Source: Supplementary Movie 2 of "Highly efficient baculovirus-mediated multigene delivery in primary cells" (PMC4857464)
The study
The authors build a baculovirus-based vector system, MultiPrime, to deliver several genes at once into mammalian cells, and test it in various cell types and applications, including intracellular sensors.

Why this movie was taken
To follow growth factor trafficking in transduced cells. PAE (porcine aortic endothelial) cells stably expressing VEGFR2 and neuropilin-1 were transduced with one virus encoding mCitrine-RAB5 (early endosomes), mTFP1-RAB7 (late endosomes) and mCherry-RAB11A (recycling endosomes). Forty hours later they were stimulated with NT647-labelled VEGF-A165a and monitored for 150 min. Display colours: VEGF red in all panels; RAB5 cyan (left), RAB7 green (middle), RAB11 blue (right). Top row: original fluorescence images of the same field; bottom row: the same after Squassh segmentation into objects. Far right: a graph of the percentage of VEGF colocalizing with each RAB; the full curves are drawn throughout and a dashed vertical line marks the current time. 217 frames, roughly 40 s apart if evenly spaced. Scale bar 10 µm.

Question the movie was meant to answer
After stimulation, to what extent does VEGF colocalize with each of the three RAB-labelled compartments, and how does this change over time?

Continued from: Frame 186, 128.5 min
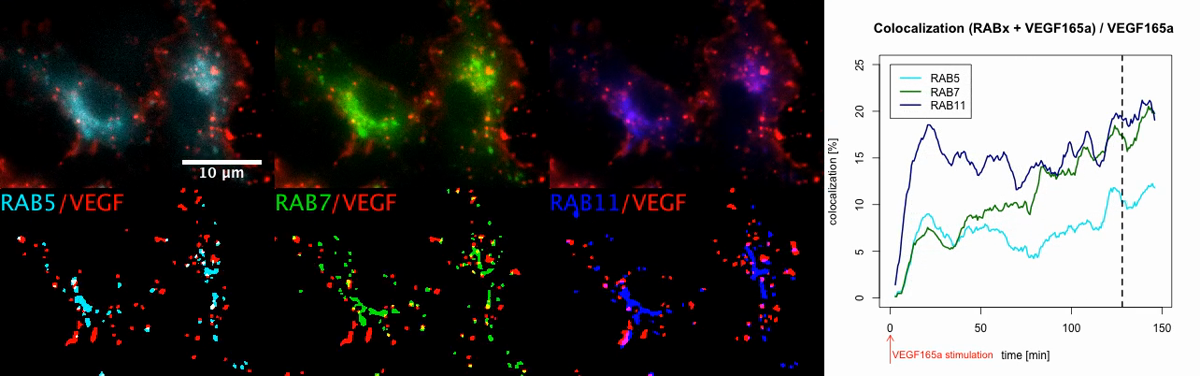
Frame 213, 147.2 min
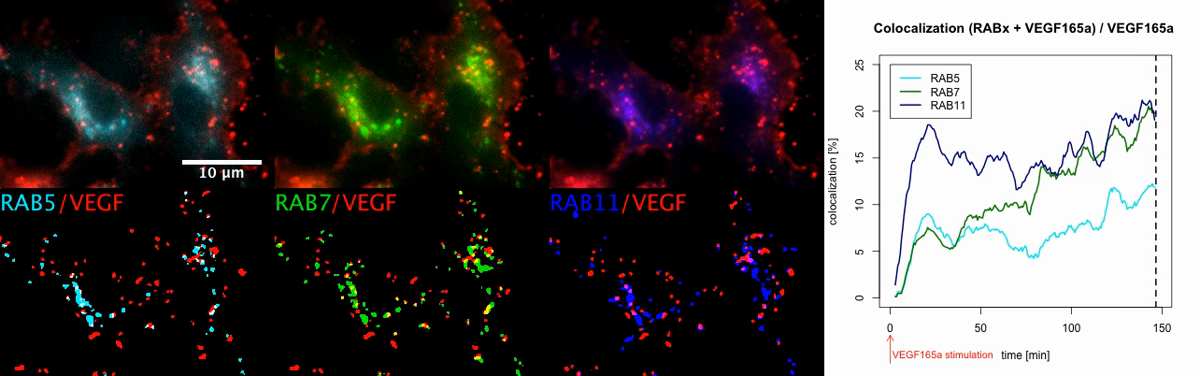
The cells end the recording with similar shares of VEGF in recycling and late endosomes, so the early RAB11 bias has largely closed. After a dip to about 18–19% for RAB11, 16% for RAB7 and 9–10% for RAB5 near 131–133 min, all three climb. RAB11 peaks near 21% and RAB7 near 20% around 138–144 min, then both slip to about 19–20%; RAB5 ends near 12%. From the dip, the amount of ligand overlapping RAB7 and RAB5 grows by about a fifth, but that overlapping RAB11 by only a few percent. The late gain is therefore clearer for early and late endosomes than for recycling ones. Continued entry and retention of older cargo in RAB7 endosomes would fit this.

The RAB11-overlapping ligand at the left cell's lower margin largely disappears by about 135 min, where the cell edge has pulled in, yet RAB11's share holds, with overlaps mainly beside the nuclei. That surface-like overlap therefore does not sustain it. RAB7 overlaps now cluster beside the right nucleus, and several appear around the left nucleus, so its late endosomes no longer look mostly empty. RAB11's branched structure again breaks up, probably partly a detection effect. Most VEGF still overlaps no single RAB.

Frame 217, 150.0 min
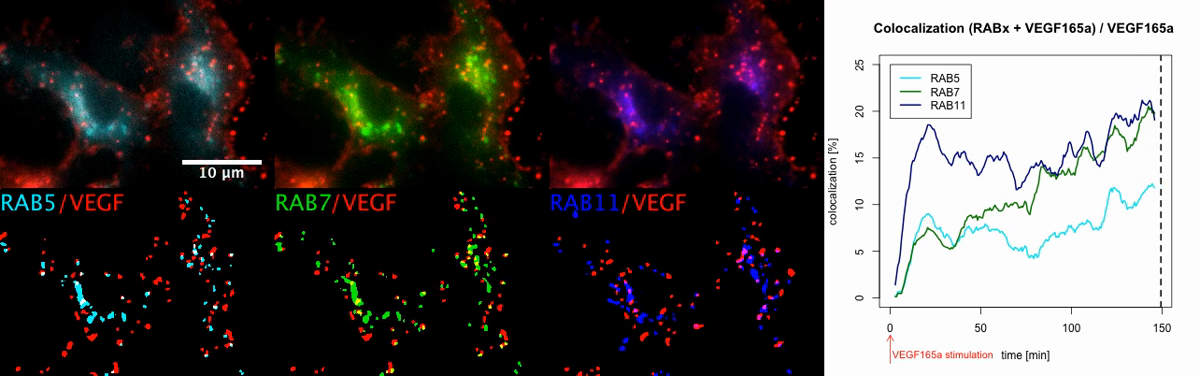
The cells show no new net movement of VEGF in these last minutes; ligand stays divided among internal spots, the RAB pools beside both nuclei and the cell margins. The left cell's elongated perinuclear RAB5 structure persists, with small VEGF spots touching it at changing places. Around the right nucleus, overlaps with all three RABs appear and vanish between frames. Small endosomes moving during 40 s could do this, but so could flicker at the segmentation threshold, so no fusion, maturation or return to the surface can be claimed.

The curves stop near 146 min, so no shares are measured here; they also start about 3 min late, as a running average would.

Over the whole movie, ligand overlaps RAB11 early, much of it away from the nuclei, then increasingly RAB7, reaching about 20% for each against 12% for RAB5. RAB11 covers more of the cell early on, and the detected ligand shrinks at each abrupt dimming, so the shares overstate both the early RAB11 lead and the later RAB7 rise. What remains fits recycling alongside late-endosomal retention, though degradation itself is never seen.

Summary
VEGF-A165a can bind VEGFR2 and neuropilin-1 together; in other endothelial work, the complex enters RAB5 early endosomes, then recycles through RAB11 or is retained in RAB7 late endosomes that lead to degradation [PMC3774154]. Here, dense surface ligand at margins and cell–cell borders becomes distinct by 5.6 min, when diffuse haze abruptly vanishes. By about 20 min the cells have internalised ligand: VEGF around the perinuclear RAB pools triples, then levels off. RAB11 overlap peaks near 18% at 21 min, mostly away from the nuclei, with RAB5 near 9% and RAB7 near 7%; all three then fall. From about 37 min RAB7 exceeds RAB5, and by 84–94 min its share of 13–14% matches RAB11, largely because detected ligand shrank at 75 min. RAB5 bottoms near 4% at about 77 min. All three then rise unevenly, RAB11 and RAB7 to 20–21% around 138–144 min and RAB5 to 12%. Around 119–122 min the left cell pulls in its ligand-rich lower edge. Recycling alongside late-endosomal retention fits this, but neither return to the surface nor degradation is seen.

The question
The movie answers partly. Its plotted shares are clear: RAB11 leads early (about 18% against 7–9%, 21–24 min), RAB7 passes RAB5 (about 37 min) and catches RAB11 (84–94 min). Near the end, RAB11 and RAB7 reach about 20% each and RAB5 12%. Frames at 0, 24.3, 74.3, 93.8 and 147.2 min show this best. True delivery is less certain. Chance placement accounts for about half of the early RAB11 overlap but only about a third of the late overlaps, so above chance RAB7 leads slightly at the end. At 33.3, 75.0 and 109.7 min the labels dim abruptly, probably through light exposure and refocusing; RAB5 and RAB7 then recover over minutes, and total segmented VEGF more than halves from 20 min to the end. The amount of ligand overlapping RAB7 therefore grows far less than its share. The curves are smoothed, and how many cells they represent is not stated. In the same study's movie of EGF in COS7 cells, RAB5 overlap reaches about 50% and falls as RAB7 climbs from under 5% to above 40%, with RAB11 mostly near 10%; VEGF shows no such clean hand-over here.

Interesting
First, RAB11 overlap leads from the first clear frame (5.6 min). Ligand might enter recycling endosomes quickly through neuropilin-1, or abundant RAB11 beneath the membrane might overlap by chance. Displaced objects suggest chance explains about half; I am unsure about the rest. Acid-stripping surface ligand and using VEGF that cannot bind neuropilin-1 would test the route.

Second, RAB5 overlap recovers from 4% near 77 min to 12%, without an equal loss elsewhere. Surface ligand may still be entering, or recycled ligand re-entering. The first part coincides with RAB5 fluorescence returning, but the gain after 116 min occurs at steady brightness and steady total ligand, so I trust it more; its cause is uncertain. A brief ligand pulse, washout and surface strip would separate these.

Third, round VEGF spots beside the nuclei often overlap no RAB, even at 150 min; about 70% of the segmented ligand area overlaps none of the three late on. Ligand may occupy unlabelled endosomes or lysosomes, or lie on membrane above. I am fairly sure the unmatched spots exist, not where they are. LAMP1 and RAB4 markers with confocal stacks and surface quenching would locate them.

